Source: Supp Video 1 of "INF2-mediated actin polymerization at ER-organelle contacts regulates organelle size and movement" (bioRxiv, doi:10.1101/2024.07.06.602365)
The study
The authors film living U2OS cells (a human cell line) to ask whether actin associated with the endoplasmic reticulum (ER) has a part in the shape, division and movement of endosomes, lysosomes and mitochondria.

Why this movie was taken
It is a close-up example for endosomes, with no drug treatment described. Cells were transfected with Rab5-mCherry (early endosomes, magenta), AC-ER GFP (an actin nanobody anchored to the ER membrane, yellow) and BFP-KDEL (general ER marker, cyan). AC-ER is targeted to the whole ER membrane, so some signal is expected along the ER anyway; BFP-KDEL is there for comparison. Top row, left to right: endosomes, AC-ER and ER in grey, then the three-colour merge. Bottom row: endosomes + ER, endosomes + AC-ER, AC-ER + ER, and a black panel with the clock. Two white arrowheads mark sites of interest to the authors. Airyscan confocal; clock 0 to 43.010 s over 21 frames (about 2 s apart if evenly spaced). Scale bar 1 µm.

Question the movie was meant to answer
What happens to the endosome at the marked sites, and how are the AC-ER and general ER signals distributed there over time?

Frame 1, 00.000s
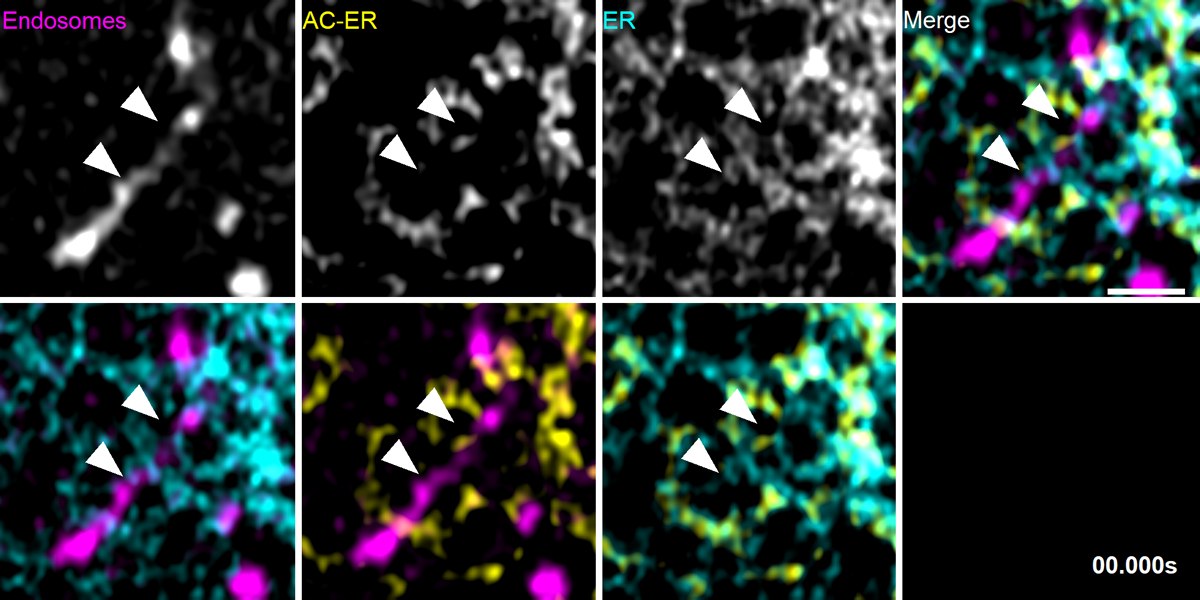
Early endosomes sort incoming cargo by drawing their membrane into tubules and cutting them, and here a Rab5-positive endosome is stretched out in a shape that could precede such a cut. Rab5, a small GTPase on early endosomes, marks a wide tapered body that narrows into a thin tubule. The tubule leads past both marked sites to a small bright bead and then, past a fainter stretch, to an opposite body lying in denser ER, about 2.9 µm away. Whether this is one continuous membrane or several compartments lined up, probably along a microtubule, cannot be told from one frame.

In other work, ER contacts promote endosomal tubule fission (PMC5412567), and on late endosomes actin and Arp2/3 form a compact structure at the bud neck that defines where the cut falls (PMC9274145). The experiment asks whether actin held at the ER membrane takes part. Because the AC-ER nanobody sits on all ER, only enrichment relative to BFP-KDEL would suggest actin there.

For now the ER forms a mesh around the endosome, while AC-ER is patchier, as expected if the probe gathers on ER near actin. Patches overlap the endosome where the tapered body begins to narrow and beside the opposite body. AC-ER is almost absent from the tubule at the site nearer the tapered body (the tapered-side site). At the other, opposite-side site it makes only one small patch at the tubule's edge. No division has yet been seen.

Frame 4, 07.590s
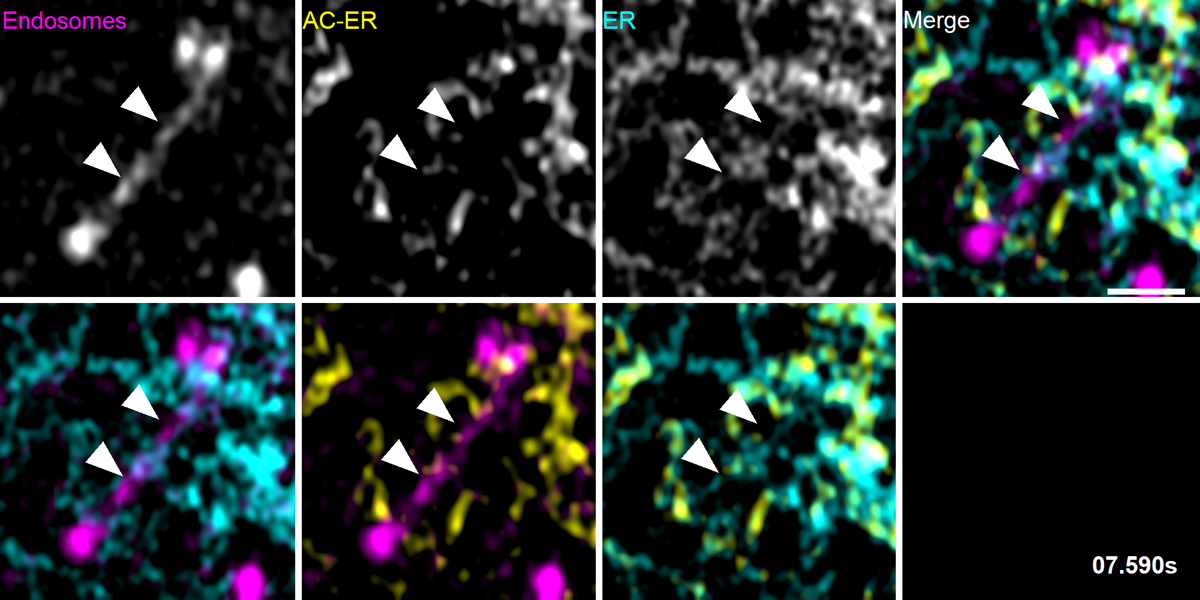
The endosome remains undivided while its Rab5 rearranges along a tubule that keeps its length. The tapered body gathers into a compact, rounder body within about 2.5 s, and a bead appears at the tapered-side site. By 5 s that bead sits slightly further along the tubule, and Rab5 beyond it is faint and broken. By 7.6 s a thin, fairly even tubule again joins the tapered body to the opposite body, which now shows two bright spots. This favours one continuous membrane, though aligned compartments are not excluded, and it means the dim gaps were not lasting cuts.

The two end bodies stay 2.9 to 3.0 µm apart throughout, so the endosome is being held extended rather than drawn out further. In other work, microtubule motors supply lengthwise tension that supports endosome fission (PMC4021352), and they may do so here. The beads would then reflect tension or uneven Rab5.

AC-ER is still sparse along the tubule. Only faint, small patches touch it at 7.6 s, slightly more than at the start at the tapered-side site and no more at the opposite-side site. BFP-KDEL already lies across the tubule at the tapered-side site, so ER reaches this membrane before AC-ER is prominent there, and nothing yet indicates local actin.

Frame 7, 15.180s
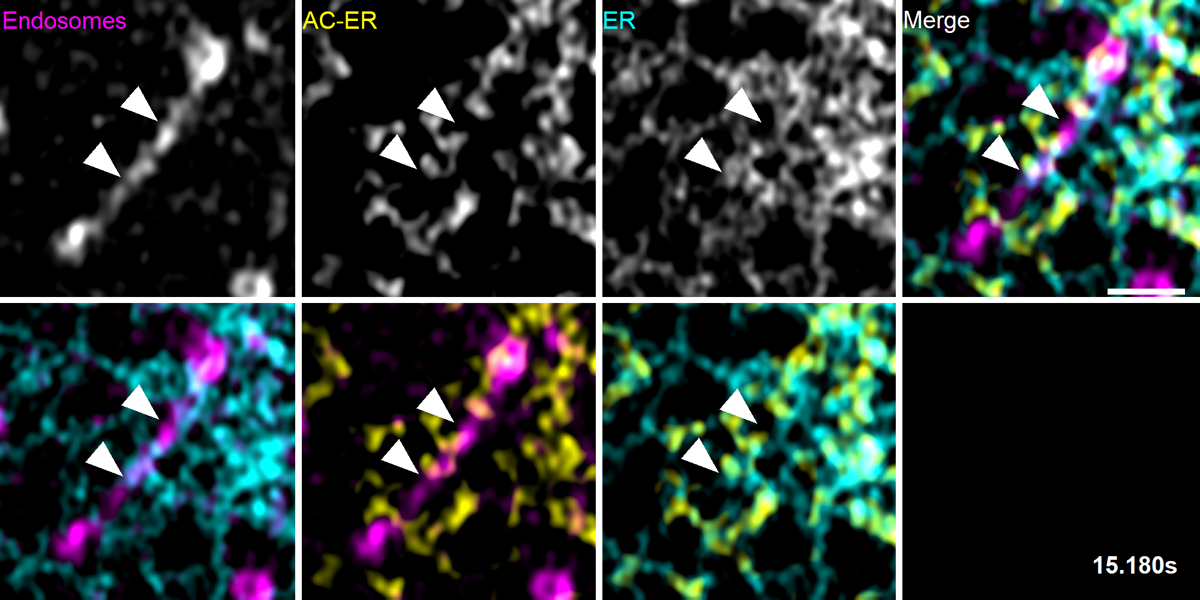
The endosome holds its stretched form without dividing, its ends still about 2.9 µm apart, while ER carrying AC-ER gathers along its tubule. A Rab5 bead sits on the tubule just beyond the opposite-side site at 10 s, is gone by 12.6 s, and Rab5 is beaded again near both sites at 15.2 s. Such short-lived swellings suggest membrane or Rab5 shifting along a tubule under tension, with necks that have not been cut. The two spots of the opposite body also draw into one, by fusion or simply by overlapping.

AC-ER changes more steadily. It is nearly absent at the tapered-side site at 7.6 and 10 s, becomes clear there at 12.6 s, and by 15.2 s forms patches between the two sites that touch and partly overlap the tubule. The comparison with BFP-KDEL is mixed. At 12.6 s AC-ER rises at the tapered-side site without more BFP-KDEL, and the patch midway along the tubule stays fairly low in it at 15.2 s, both of which favour local actin. By 15.2 s, however, BFP-KDEL has risen strongly at the tapered-side site too, so much of that gathering could be ER itself arriving. Similar patches lie away from the endosome, and constriction by any of them is unproven.

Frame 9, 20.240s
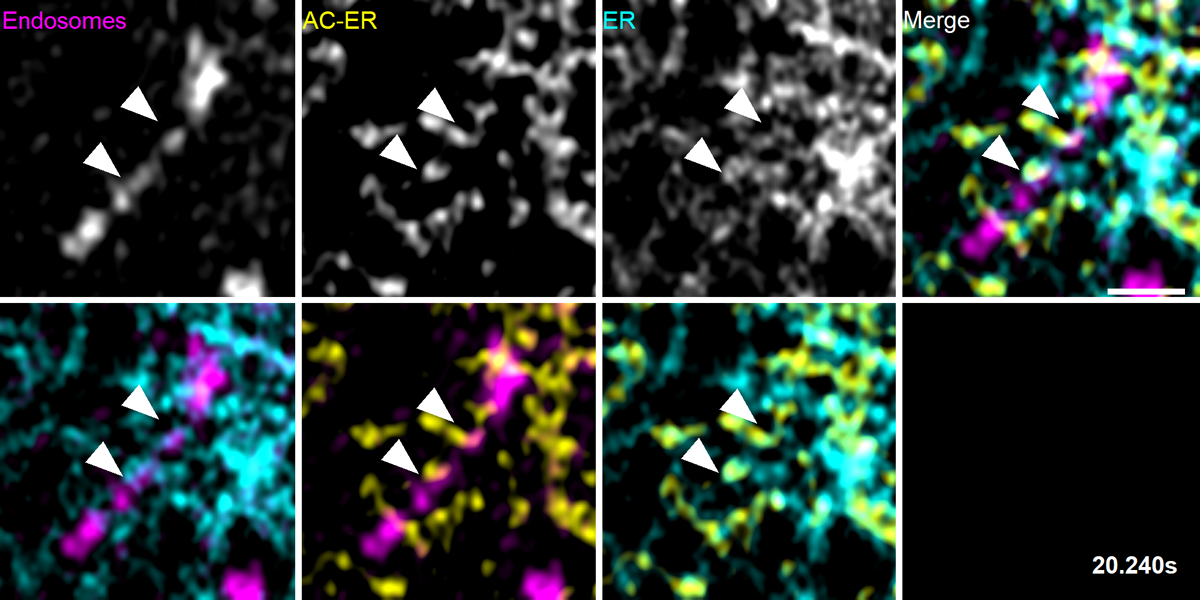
The tubule now looks close to breaking and the whole endosome shortens, which may be the start of division. At 17.7 s Rab5 still joins the two end bodies along a thin strand. By 20.2 s it has split into an elongated opposite body, an isolated bead next to the opposite-side site, a dim beaded stretch by the tapered-side site, and the tapered body. Over the same 5 s the end bodies move toward each other, from about 2.85 to 2.45 µm apart. A tubule under tension could pull its ends together in this way, or motors could have shifted them. Earlier gaps refilled, so a cut cannot yet be called.

AC-ER consolidates as this happens: the patches become a short strand reaching the tubule beside the bead at the opposite-side site and a compact patch at the tapered-side site. BFP-KDEL is weak along the strand, lower than in most equally bright AC-ER patches elsewhere, so relative enrichment is convincing there. The tapered-side patch sits on a clear local peak of BFP-KDEL, but AC-ER there nearly doubles over this interval while BFP-KDEL stays level, so AC-ER is increasing beyond simple ER arrival. This timing fits ER-linked actin helping to constrict the tubule, but ER rearranging around it remains possible.

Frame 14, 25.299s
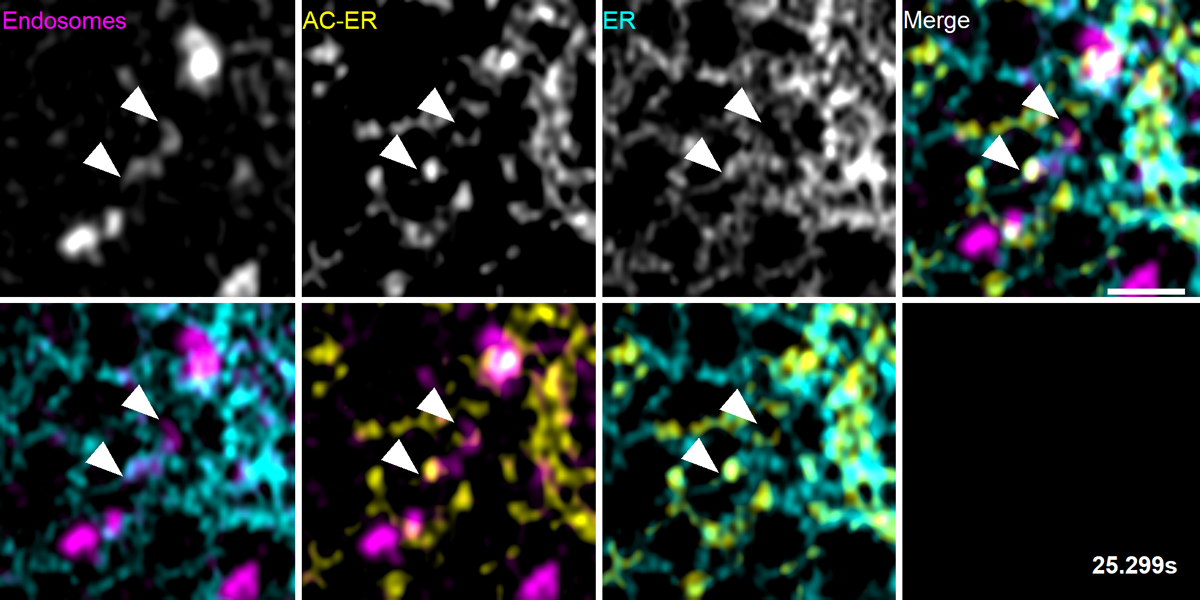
The endosome now appears to divide, losing its connections on both sides of the middle tubule. At 22.8 s Rab5 runs along most of the tubule again, dimmest close to the two marked sites, so the breaks at 20.2 s were not final. The end bodies are then still only about 2.4 to 2.5 µm apart. By 25.3 s three pieces remain: the opposite body, a dim middle fragment between the sites, and the tapered body with a bead beside it. The opposite body springs back by about 0.35 µm, restoring a spacing of about 2.8 µm, and the once-straight middle stretch has curled. Release of a taut tubule would do both, making two cuts more likely than Rab5 loss alone, though a very thin or Rab5-poor link could remain.

AC-ER patches overlap the tubule near both sites at 22.8 s. By 25.3 s AC-ER has faded at the opposite-side site, while at the tapered-side site it becomes a compact, much brighter spot at the fragment's end. Overall BFP-KDEL at that site barely changes as the spot brightens, which suggests more ER-linked actin. The spot also coincides with a local peak of BFP-KDEL, about two and a half times its immediate surroundings, so concentrated ER probably contributes. The timing fits a role in scission but does not prove it.

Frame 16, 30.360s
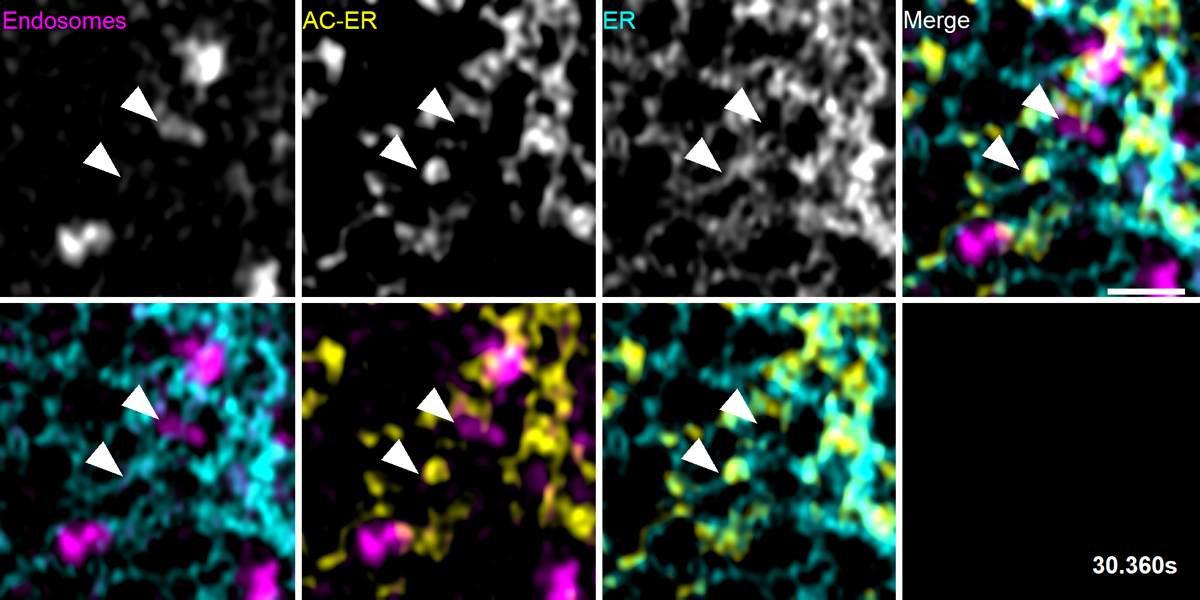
The middle fragment now behaves as a separate carrier, which strengthens the case that the endosome has divided, at least from the tapered body. By 27.8 s the curled membrane has shortened into a compact rod between the two sites. By 30.4 s a similar rod lies beside the opposite-side site, about 0.4 µm closer to the opposite body, and Rab5 is gone from the tapered-side site. If these are the same fragment, recoil or a motor probably moved it. The tapered body has not followed, and the gap to it has not refilled as earlier ones did. Separation from the opposite body is less certain, because the gap there is short and could hide a thin link.

The AC-ER spot at the tapered-side site persists and looks rounder with almost no Rab5 on it, so it stays with the ER rather than travelling with the fragment. BFP-KDEL also peaks at the spot, strongly at 27.8 s and about twofold over its surroundings at 30.4 s, as it does at other bright AC-ER patches in the field. The spot is therefore a dense piece of ER as well as an AC-ER accumulation, and extra actin there is likely but not isolated. AC-ER also lies between the fragment and the opposite body, but dense AC-ER nearby makes that overlap weaker evidence.

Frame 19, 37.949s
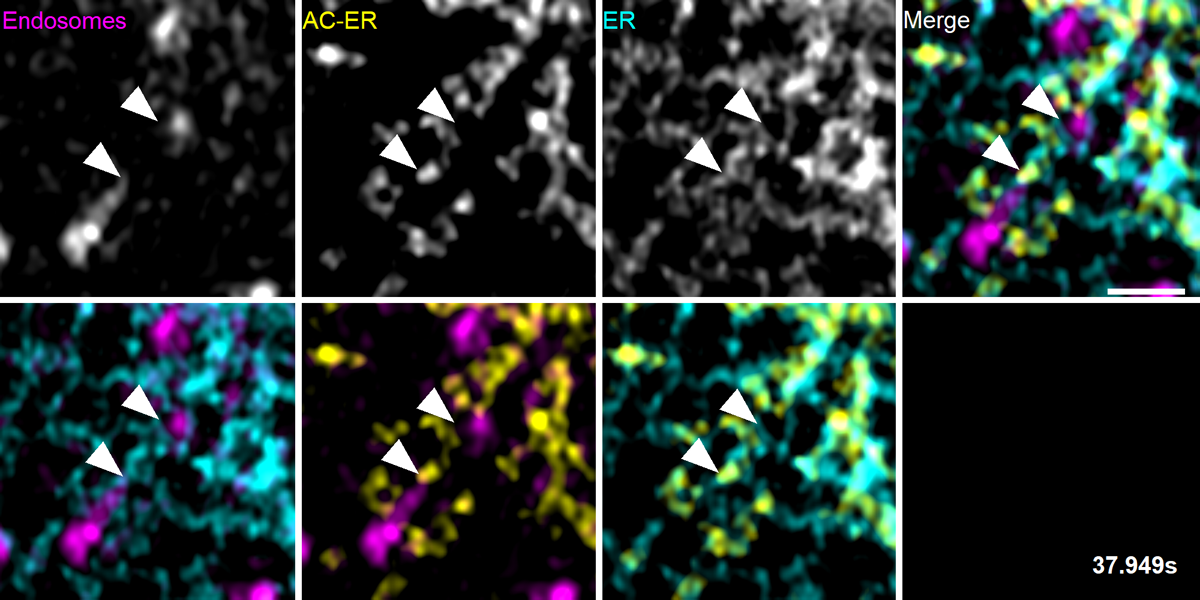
The pieces now move independently, which makes separation from the opposite body more convincing too. That body shifts roughly 0.7 µm away from the marked sites, while the middle fragment moves less than 0.2 µm beside the opposite-side site, changing from a rod to a compact spot, then a short rod, then a dimmer spot. A taut link would probably have dragged it along, though a slack or Rab5-poor one cannot be excluded.

The tapered body keeps only a short side lobe until 35.4 s, then within about 2.5 s extends a Rab5-positive tubule of about 0.7 µm to the tapered-side site. A motor could pull it along the same track, or membrane could refill an invisible remnant of the old tubule. Its tip meets the AC-ER spot but stops about 1 µm short of the fragment, so the endosome has not visibly rejoined.

That AC-ER spot broadens and dims at 35.4 s, then is compact again when the tubule arrives. BFP-KDEL is clearly raised in it at 35.4 s and less distinct at 38 s, when AC-ER is compact again. The two signals therefore vary separately to some degree, which fits actin on a lasting piece of ER that outlives the apparent cut. No second cut is seen.

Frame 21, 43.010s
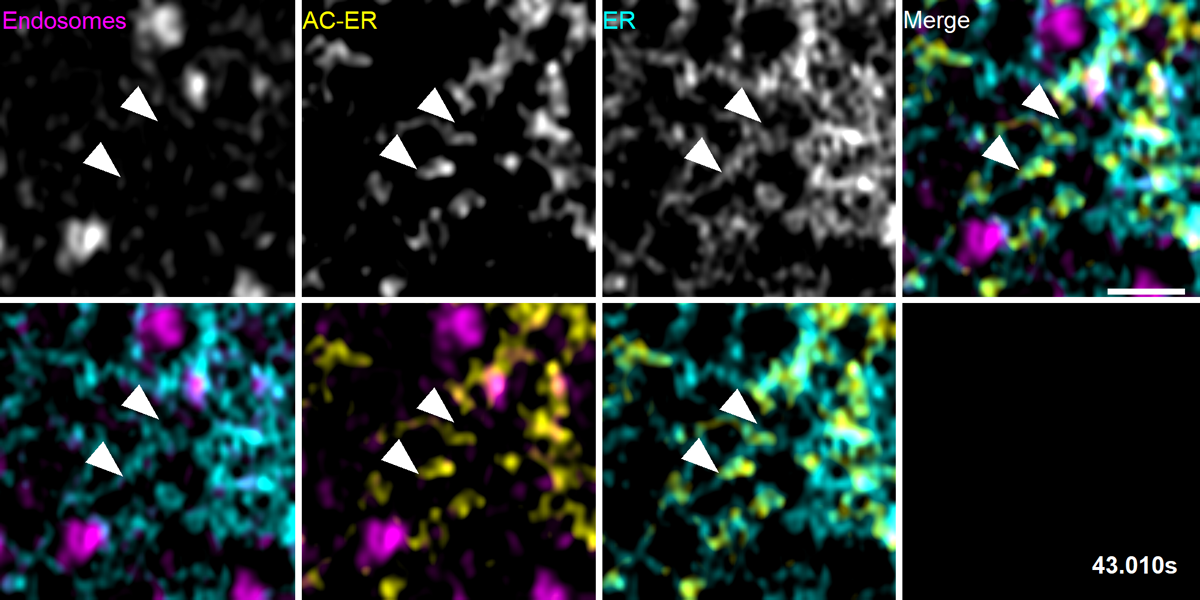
The divided endosome stays apart to the end of the movie. The tapered body withdraws its tubule within about 2.5 s and becomes compact again, with no Rab5 fragment left at the tapered-side site. This suggests retraction rather than a second cut, and weighs against rejoining, although the tubule could have lost Rab5 or left focus. The opposite body remains a separate, rounded body.

The middle fragment is harder to follow. At 40.5 s only a dim, two-spotted Rab5 streak lies near its last position, about 0.45 µm further from the opposite body, and at 43.0 s that is gone, while a bright spot appears about 0.9 µm from the opposite body. A motor may have carried the fragment there, but another endosome entering focus is equally possible.

AC-ER persists at the tapered-side site without Rab5, bright at 40.5 s and elongated and slightly displaced by 43.0 s. BFP-KDEL is still raised there at 40.5 s but falls nearly to its surroundings at 43.0 s while AC-ER stays bright, so at the end the patch is convincingly AC-ER-enriched and probably marks actin on the ER. Overall, AC-ER gathered at the tubule before it apparently divided, which supports involvement in scission but does not show that actin caused it.

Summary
Early endosomes sort cargo by drawing out membrane tubules and cutting them, and ER contacts are known from other work to promote the cuts (PMC5412567). Here a Rab5-positive structure spans both marked sites, with a tapered body and an opposite body held about 2.9 µm apart. From 0 to 22.8 s the tubule thins, beads and refills, so its gaps are not lasting cuts. AC-ER, sparse at both sites at 0 s, appears at the tapered-side site by 12.6 s and touches the tubule in patches by 15.2 s. By 20.2 to 22.8 s the ends are drawn together to about 2.4 to 2.5 µm. At 25.3 s Rab5 separates into the opposite body, a curled middle fragment and the tapered body, and the opposite body springs back by about 0.35 µm. The fragment probably moves toward the opposite body by 30.4 s, and that body later moves away on its own. At 38 s the tapered body sends a brief tubule toward the old site, then withdraws it. No rejoining is seen by 43 s, and the middle fragment's final position is uncertain.

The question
The movie answers it partly. The endosome most likely divides near both marked sites between 22.8 and 25.3 s, supported by the recoil and by the pieces that stay separate afterwards, although a thin or Rab5-poor link cannot be excluded. At the tapered-side site AC-ER climbs from almost nothing to a bright spot, one of the largest rises anywhere in the field, while BFP-KDEL rises much less. The spot nevertheless sits on a local peak of BFP-KDEL for most of the time, so ER gathering and added actin probably both contribute. At the opposite-side site AC-ER is briefer, strongest at 20.2 s and faded by 25.3 s, but BFP-KDEL there is low, so relative enrichment is clearer. Similar patches elsewhere and a single example mean the movie shows association, not that actin causes division.

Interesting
First, the tubule thinned and refilled for over 20 s, then shortened by about 0.4 µm before the lasting break and recoiled after it. Constriction may be reversible until rising tension and a final step commit it, or Rab5 may redistribute along intact membrane. I am fairly sure of the fluctuations and the recoil, less of their cause. Faster imaging with a membrane or luminal marker, plus photobleaching one end, would test continuity, and blocking motors would test tension.

Second, AC-ER remained at the tapered-side site for about 18 s after the break, without Rab5 for much of that time. On late endosomes, actin at the bud neck also persists through fission and does not leave with the bud (PMC9274145), so a lasting platform is plausible, here possibly on the ER. I am fairly sure of the persistence, but not that it is actin. An independent actin label, an ER-anchored control without the nanobody, and inhibition of actin assembly would help.

Third, a tubule from the tapered body returned to that same AC-ER spot at 38 s and then withdrew. It may have followed the same microtubule or been captured by the ER; coincidence is possible in one event. Microtubule imaging and tether depletion across many endosomes could distinguish these.

